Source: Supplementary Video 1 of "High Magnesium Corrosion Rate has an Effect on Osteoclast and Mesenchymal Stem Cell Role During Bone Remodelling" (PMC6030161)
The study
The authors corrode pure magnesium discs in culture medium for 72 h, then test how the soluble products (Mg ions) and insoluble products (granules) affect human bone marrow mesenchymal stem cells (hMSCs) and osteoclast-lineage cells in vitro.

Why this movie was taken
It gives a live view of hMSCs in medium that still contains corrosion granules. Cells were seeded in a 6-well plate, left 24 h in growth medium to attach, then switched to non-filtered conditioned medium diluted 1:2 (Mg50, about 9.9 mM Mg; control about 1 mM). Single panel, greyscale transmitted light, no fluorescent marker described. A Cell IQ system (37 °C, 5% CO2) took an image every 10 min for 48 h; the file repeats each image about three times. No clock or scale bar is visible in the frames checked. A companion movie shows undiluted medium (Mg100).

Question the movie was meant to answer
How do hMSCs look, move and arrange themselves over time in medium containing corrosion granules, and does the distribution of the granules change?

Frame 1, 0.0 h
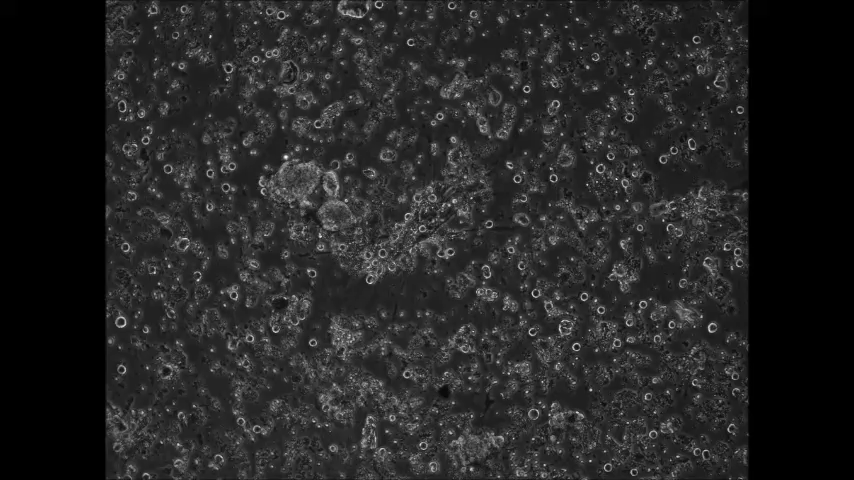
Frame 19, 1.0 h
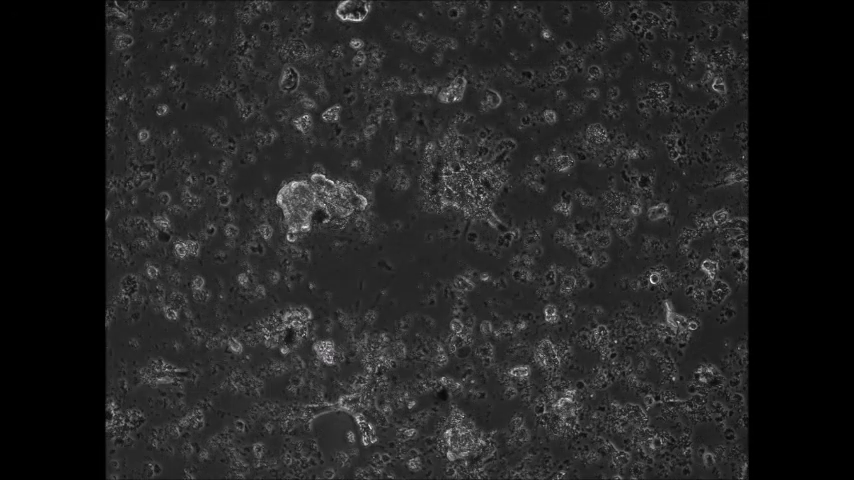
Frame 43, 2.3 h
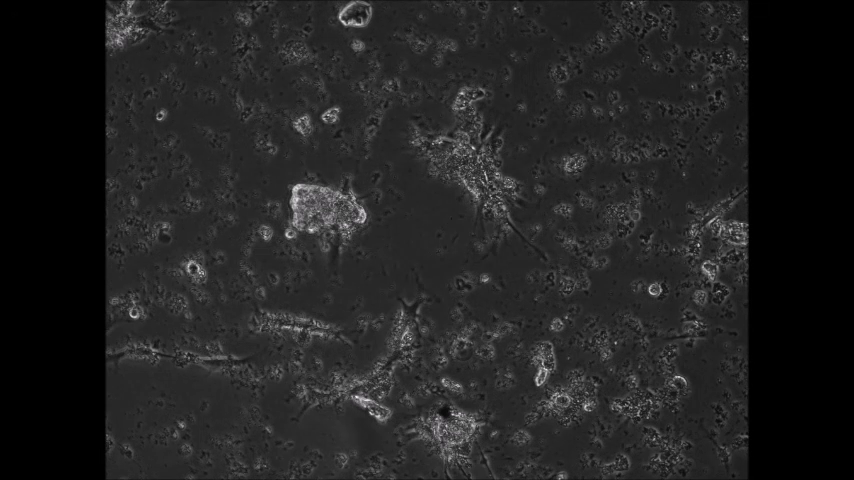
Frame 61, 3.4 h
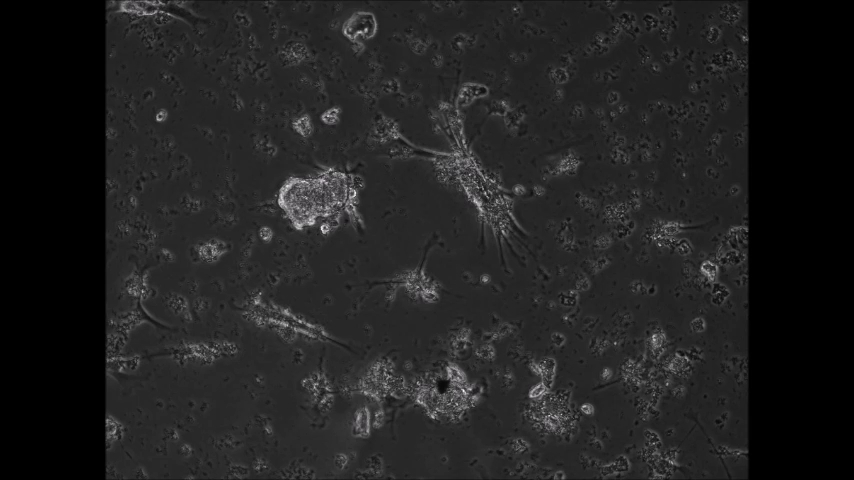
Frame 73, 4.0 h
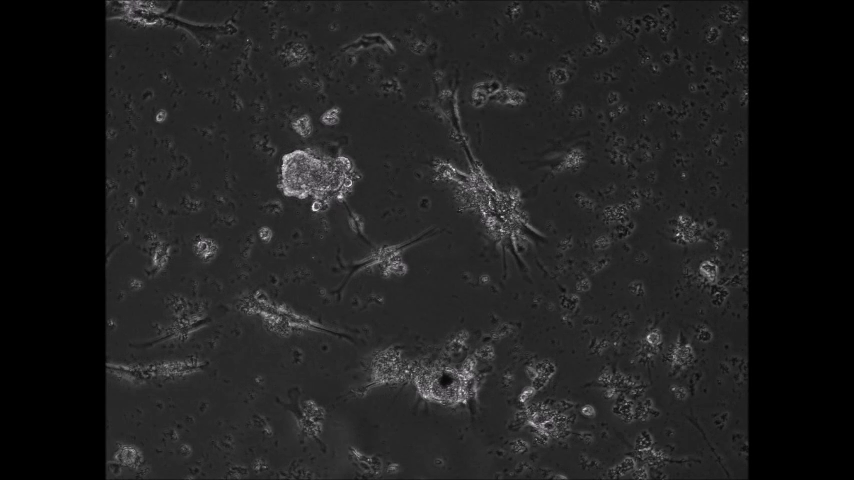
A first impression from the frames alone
A near-black body is gathered into the lowest heap, travels with it for two days and alternates between a spot and a slit. The notes do not mention this body. Seen: a dark spot lies in the granule field at 0.0 h, the lowest heap assembles around it by 2.3-4.0 h, and it then moves with that heap to 48.0 h, so it is not dirt on the optics. It looks round or square at 6.7-16.4 h, slit-like at about 17.8-23.3 h, squarer at 37.0 h, narrow again at 38.4-39.7 h and square to the end. Another dark spot sits between the lobes of the compact clump at 1.0 h and is not visible at 1.3 h. Inference: it could be an opaque metal or corrosion flake tilting as cells remodel the heap, which would make it a built-in marker of heap rotation and perhaps the seed around which the heap formed. A real hole between cells that opens and closes is the main alternative.

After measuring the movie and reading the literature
Moving cell heap picks up an opaque speck
In one movie, one dark solid speck about 15-18 micrometres across lies loose in the dish, is picked up at about two hours by a nearby heap of stem cells and corrosion granules, and is carried off-centre in it for two days while its outline narrows to a slit and widens again, perhaps because it is tilted, although partial covering was not ruled out.

The test that would settle this, a z-stack or chemistry on the body, cannot be run. The image tests of tilting came out mixed, and everything below rests on one body in one movie.

Magnesium discs corroded in medium shed granules, and the paper shows stem cells herding them into heaps. One Mg50 heap also carries an angular, near-black fleck about 15 by 18 micrometres. The first reader proposed a solid flake that seeds the heap and tilts as cells remodel it.

That it is solid is well supported. Its grey level is 11, against 40 for bare dish and 22 for the next darkest spot at 3-16 h, so it is not a window onto the dish. It already lies loose at time zero, before a heap touches it. Its steps match those of the heap up to 27.5 h, with correlations of 0.79-0.88; later the measure fails, at 0.40 and 0.26, when the segmented heap fuses with its neighbour in some images.

It is not the seed. A granule heap already exists below it and they touch at 2.2-2.3 h. It then rides at 0.42 heap radii from the centre (136 images).

The spot-to-slit change is real, with three or four slit episodes depending on cut-offs. In the first, width falls from 10.7 to 3.1 pixels and length from 12.7 to 10.5; it ends nearly its original shape.

Why it narrows is not settled. Equal shrinkage is rejected in 13 of 13 images, but a straight-edge cover fits better than tilt in 10 of 13. Relative to nearby granules, both edges move in 4 of 8 transitions and mainly one edge in the other 4. The mirror test for a turn-over was uninformative. I still lean slightly to tilt, at about 0.55, because translucent granules should not hide an opaque plate in transmitted light. That is inference. That cells do the turning is untested, and fleck area did not follow heap area or elongation, so the heap-rotation marker is unsupported.

Identity is unknown. The control still shows a similar speck, so debris is a serious candidate. The clump's dark spot is greyer and fades by 1.3 h. In Mg100, 0 of 1 movie opened, no such cycle was seen; its dark patches are lost as a heap forms.

The nearest paper opened is the source itself: it reports cells gathering granules and shows this speck unlabelled in Fig 4E and 4G. What is left as new is small: one opaque speck swept up and carried, a modest case of a reported behaviour.

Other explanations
(a) Opaque solid partly covered by granules or cells, with little tilt: about 0.35. For: cover fits better in 10 of 13 images; one edge dominates in 4 of 8 transitions; the clump's spot and the Mg100 patches do fade from view. Against: translucent cover should leave it dark; both edges move in the other 4 of 8. A mixture with tilt is quite possible.
(b) Hole or gap that opens and closes: about 0.03. Bare dish is 40, the body 11, and it exists before contact.
(c) Dirt on the optics: about 0.01. Tracked path is over 400 px and follows the heap.
(d) Focus change alone: about 0.03. Nearby granules look sharp in slit images and narrowing is along one axis; no focus measure was made.
(e) Gas bubble or dead pigmented cell: about 0.04. Angular, uniformly black, lasts 48 h.
(f) Seed of the heap: about 0.02. The heap existed first and the body is off-centre.
(g) Identity only, ordinary debris rather than Mg metal or corrosion flake: about 0.4. A similar speck is in the control still.

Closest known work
Nearest opened: PMC6030161 (source): cells gather granules into heaps, and its stills show the speck without comment. Left as new: one tracked opaque body carried off-centre, with 3-4 slit episodes.
PMC5151114 (opened by passages): Mg and Mg corrosion particles, about 20-100 um with some under 10 um, given to macrophages, so particles of this size are known. Differs: no tracking of one particle in a cell heap in the passages read.
PMC5638882 (abstract opening only, not opened): position and angle of nanorods tracked in living cells; reading rotation from an embedded particle is a known kind of measurement.
PMC4786967 (abstract opening only, not opened): osteoblasts with metal and cement debris.
Eight searches listed no paper on an opaque fleck tilted inside a stem-cell and granule heap; this covers titles and abstracts in open PMC only.

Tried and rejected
Nearest-object tracking lost the body in the slit phase; replaced by hand-anchored tracking. Darkness comparison spoiled by black borders was redone inside the image. The first tilt-versus-cover fit favoured tilt but gave the cover model poor starting values; refitted with synthetic controls, cover wins 10 of 13. Mirror-flip test could not tell mirrored from unmirrored even within a phase (6/10, 3/6, 7/12). Edge motion relative to granule flow split 4 of 8 against 4 of 8 and has no positive control. Heap segmentation fuses with its neighbour in some images after about 28 h. Apparent final area loss (81-87 to 70 px) could be tilt, focus or cover and is not read as dissolution.

